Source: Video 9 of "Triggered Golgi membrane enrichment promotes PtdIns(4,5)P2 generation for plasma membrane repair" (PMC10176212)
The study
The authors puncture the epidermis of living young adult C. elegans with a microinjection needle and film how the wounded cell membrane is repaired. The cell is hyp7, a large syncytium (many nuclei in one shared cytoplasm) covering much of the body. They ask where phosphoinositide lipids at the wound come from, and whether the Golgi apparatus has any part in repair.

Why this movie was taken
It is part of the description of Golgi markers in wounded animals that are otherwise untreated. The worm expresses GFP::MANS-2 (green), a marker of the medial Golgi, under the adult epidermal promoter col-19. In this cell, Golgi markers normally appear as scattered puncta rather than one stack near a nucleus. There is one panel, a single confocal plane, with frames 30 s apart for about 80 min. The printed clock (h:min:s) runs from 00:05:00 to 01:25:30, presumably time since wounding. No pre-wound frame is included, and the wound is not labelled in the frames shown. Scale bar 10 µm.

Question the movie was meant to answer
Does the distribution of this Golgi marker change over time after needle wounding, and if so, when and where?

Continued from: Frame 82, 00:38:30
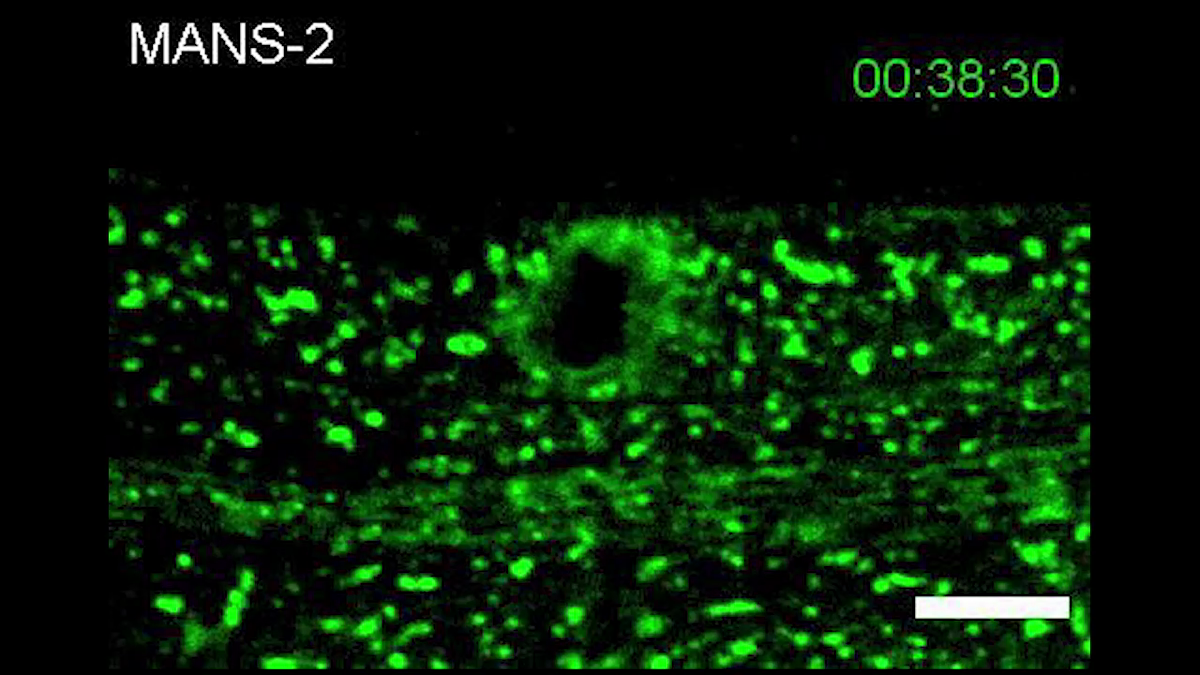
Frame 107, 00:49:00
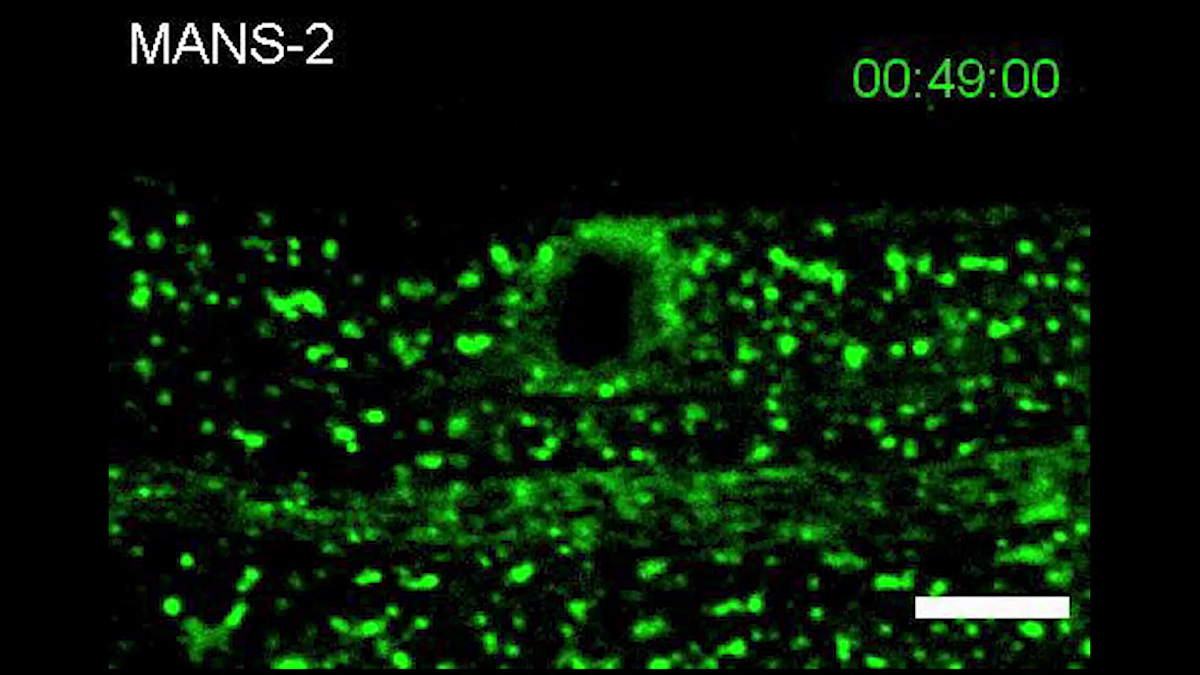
The MANS-2 collar fluctuates around the wound but holds its marker better than the rest of hyp7: it dims by about a tenth while the epidermis farther away dims by about a fifth, probably mostly bleaching. The lower side refills into a continuous band by about 44 min, then breaks up again into a few puncta in thin haze. The far lateral side, next to the large elongated cluster, is dimmest at about 44 min and only partly recovers by 49 min. The opposite side narrows and becomes more beaded, and the upper edge stays brightest. Fine Golgi elements may be rearranging into discrete puncta, though fading haze and a focal shift could contribute.

The opening is still about 5 by 7 µm, but the area without marker grows by roughly 15% as the faint haze just inside the belt disappears. The wound may be widening, or that thin layer may only have fallen below visibility.

Large stacks still don't enter the collar. Clusters on both sides shift about 0.5 µm toward the gap, while those beyond the striated band barely move, which fits weak local tension better than body shortening this time. Far away, the beaded rod separates into two pieces, so its joining was reversible.

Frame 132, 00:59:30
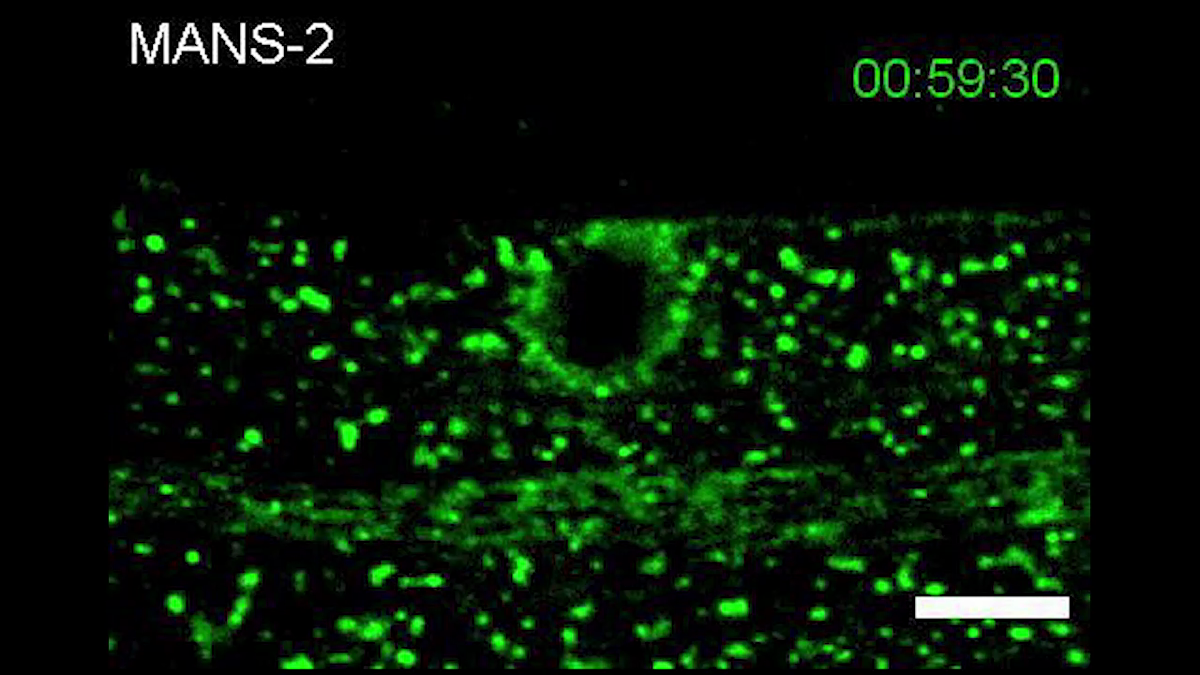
The fine MANS-2 membrane around the wound shows as a narrower, beaded ring, and it stands out more because the rest of the epidermis fades. The collar first refills as broad haze by about 52 min. The side beside the elongated cluster then gathers into a row of puncta, the lower side joins it as a continuous arc by about 56 min, and haze outside the ring fades. By 59.5 min, beads line most of the ring about 1–3 µm from the gap; the upper edge stays more diffuse. Small Golgi elements may be clustering in place, perhaps held by wound-edge cytoskeleton. However, puncta everywhere in hyp7 become more distinct by a similar factor, so loss of haze through bleaching, or a slight focus change, could expose beads that were already there.

The marker-free opening has grown a little more, to about 5.5 by 7.5 µm, so hyp7 is not closing it.

Two stacks at the ring's upper shoulder draw closer together and one now abuts the ring, the first hint of larger stacks joining. Clusters on that side shift about 0.5 µm, as does the gap itself, while those opposite barely move, so tissue displacement remains likely and general recruitment unsupported.

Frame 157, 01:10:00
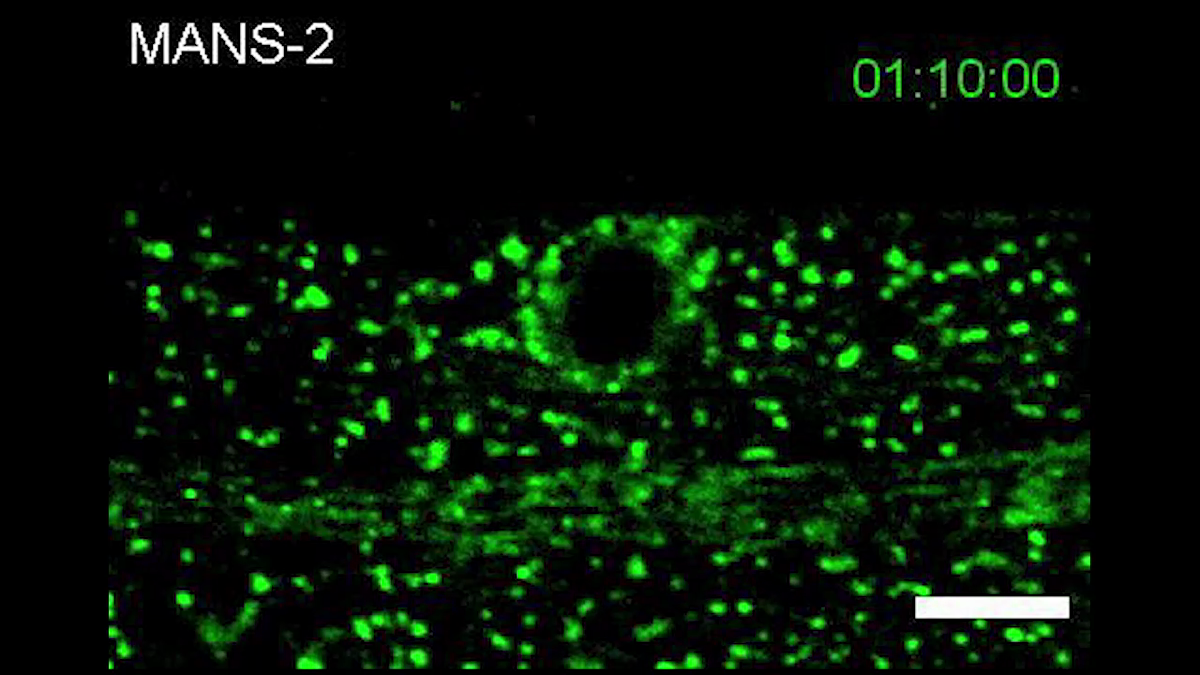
Fine Golgi membrane around the wound keeps consolidating into discrete elements, now along the upper edge too, while hyp7 still does not close the gap. The opening measures about 6.5 by 7.5 µm, some 15% larger in area than 10 min ago; faint haze inside the belt keeps receding, so a softening margin or small focal shift could contribute. The upper edge, long the haziest part, breaks into separate MANS-2 puncta mainly between 68 and 70 min. On its far shoulder, neighbouring puncta form a larger body by about 68 min, and the opposite side becomes a tight row of beads. Punctate contrast rises by about a quarter in the ring and hardly at all elsewhere, so this beading is local and small Golgi elements probably cluster or fuse in place. The ring is not simply strengthening: its lower lateral side, away from the elongated cluster, thins into a break by 70 min.

Of the two shoulder stacks, the inner one lies in the ring, while the outer rounds up and stays outside. The elongated cluster meets the ring by about 66 min. Contact at the rim is therefore more common, but flanking stacks shift inward only about 0.5 µm, so general recruitment remains unsupported.

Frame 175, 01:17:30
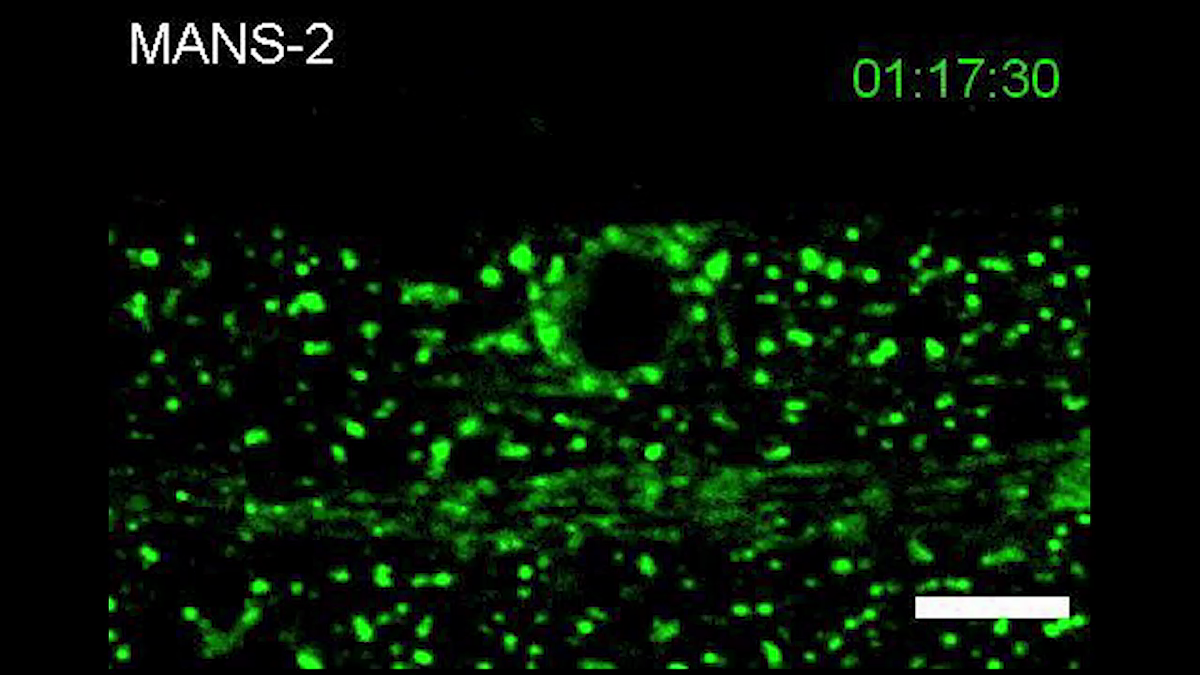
Hyp7 is suddenly stretched along the body axis around a wound that stays open. Golgi clusters on the side opposite the elongated cluster hold roughly in place until 77 min, then shift together away from the gap by 1.5–2 µm within 30 s. Material in and beyond the striated band there moves the same way, while clusters on the other side shift slightly outward, an extension of about 5% in every row. Such an abrupt, shared shift probably reflects body-wall muscle relaxing or the worm moving, not Golgi transport. Much of the earlier convergence may likewise have been mechanical.

The gap moves with the tissue by about 0.6 µm but stays near 7 by 7.5 µm. Around it, beads beside the elongated cluster merge into thicker pieces, and the lower edge resolves into a few main clumps, though the total number of distinct bodies in the ring does not fall. The break on the opposite lower side widens, leaving an incomplete ring. It was already wide by 73–76 min, so the stretch did not cause it, although a changed focal plane could. Fine Golgi elements may still be clustering or fusing locally. Flanking stacks are still not recruited.

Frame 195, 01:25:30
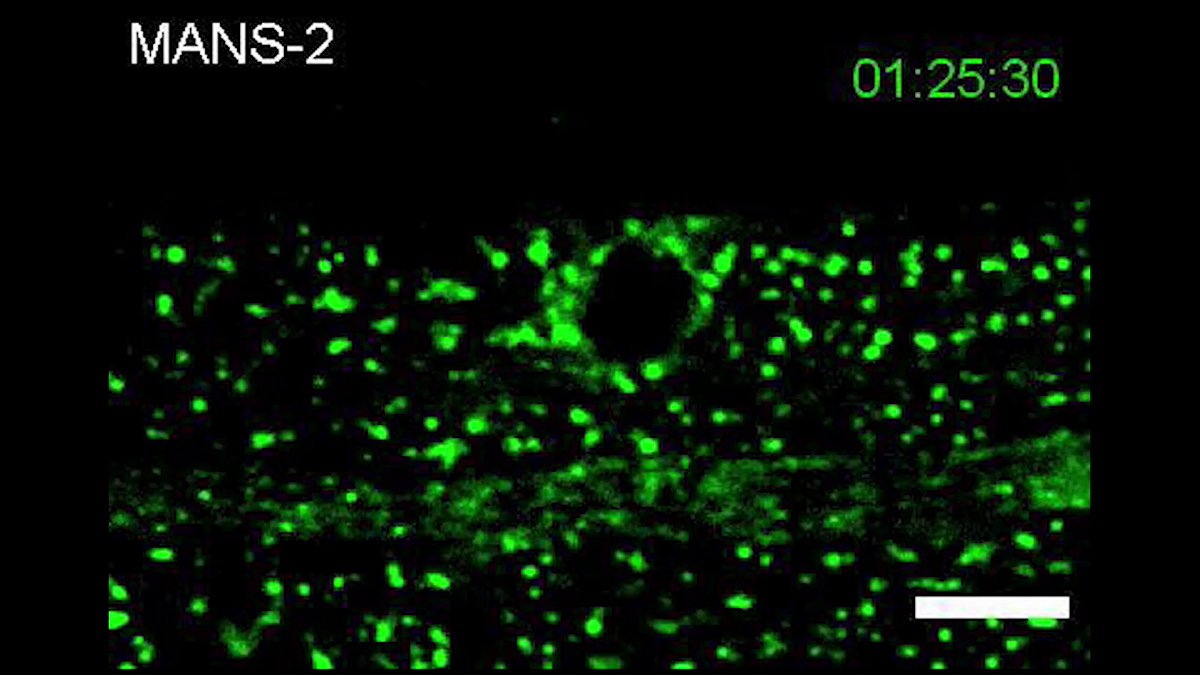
Hyp7 ends the movie with the gap still open, about 7 by 8 µm, ringed by local Golgi membrane. The break noted at 77.5 min was not lasting: by about 84 min a thin MANS-2 arc rejoins much of that side, hugging the gap. Opposite, beads and the elongated cluster join into a thick, irregular mass, while the lower edge stays as two clumps. Small Golgi elements probably keep clustering or fusing in place.

Clusters on the elongated cluster's side drift 1–1.7 µm toward the gap. Those opposite move inward about 1 µm, jump back outward by up to 2 µm between 81.5 and 82 min, then return; tissue beyond the striated band moves the same way. This supports muscle or body movement rather than Golgi transport, and the jump may also have changed which part of the rim is in focus.

Overall, the marker redistributes locally: the ring is now about 2.5 times as bright as the rest of the epidermis, having started no brighter. Haze forms a collar by 20–30 min and beads are clear from about 60 min, without clear long-range stack recruitment. The marker can't show whether the plasma membrane has resealed.

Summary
Hyp7 is one large cytoplasm with many small Golgi stacks scattered through it. The needle wound is probably the sharp gap that excludes MANS-2. At 5 min, stacks are dispersed and the rim is no brighter than elsewhere. From about 12–15 min diffuse marker builds up around the gap, and by 23.5–30 min it is a nearly continuous collar, almost twice as bright as the rest. The epidermis away from the wound loses about two thirds of its signal over the movie, probably by bleaching, yet the collar brightens until about 30 min and ends about 2.5 times as bright as its surroundings, so the local gain is not a fading artefact. The ring looks beaded by 59.5 min. From 68 min it beads further, breaks on one side, thickens on the other and partly rejoins.

The gap narrows from 6.4 to 5.1 µm by local edge movement up to 10 min, then to 4.5 µm by 23.5 min. That second part is no more than the body's own shortening, roughly 15–20% between 10 and 38.5 min, which carries Golgi clusters inward on both sides of the striated band. The marker-free area then grows, to about 7 by 8 µm. Distant stacks reshape but show no sustained travel of their own. The marker cannot show whether the plasma membrane resealed.

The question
Yes, the MANS-2 distribution changes, mainly within about 1–4 µm of the presumed wound. It is scattered at 5 min, a diffuse collar at 15.5 min, a near-continuous ring at 23.5–30 min, beaded at 59.5 min and coarser and uneven at 85.5 min. The movie answers clearly when and where the marker accumulates, but only partly what this means. It cannot separate Golgi fragments from enzyme in vesicles or ER, or local rearrangement from delivery out of other planes. In a companion movie of another wounded worm, the trans-Golgi marker TGN-38 also gains around the wound, from about 1.2 to 1.8 times the field in 70 min, but there the gap shrinks by more than half, so the open gap here is not the rule. The missing pre-wound frame, unlabelled wound, single plane and single animal prevent attributing every change to wounding. It does not test whether the Golgi supplies phosphoinositides or aids repair.

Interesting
1. The collar is haze before it looks beaded (23.5 versus 59.5 min). Golgi membrane near the wound may vesiculate and then reassemble, or enzyme may pass through the ER. Up to 59.5 min, however, puncta become more distinct across the whole cell by a similar factor; only the later beading, from 59.5 min on, clearly exceeds that. Fairly sure of the haze, unsure of the early beading and of the cause. Test: co-image ER and cis/trans-Golgi markers with less bleaching, and photoconvert collar or distant stacks to trace the source.

2. The brightest part of the belt sits 2–2.5 µm from the gap at 30 min but 0.5–1.5 µm from it by 85.5 min. The belt itself moves little; mostly, the faint haze inside it disappears and the dark area grows. An actin-rich zone may exclude Golgi early and later dissolve, or the thin inner layer may fade below visibility or leave the plane. Low confidence in the cause. Test: z-stacks with actin and plasma-membrane markers, with and without actin inhibition.

3. Distant Golgi shifts from large irregular clusters at 5 min to smaller, rounder puncta by 59.5 min. This could be a cell-wide wound response, or mounting stress. Bleaching and early display saturation exaggerate it, but it remains when the same brightest fraction of the area is compared. Moderately sure of the trend, unsure it reflects wounding. Test: measure puncta in unwounded, identically imaged worms and far from wounds, with pre-wound frames.

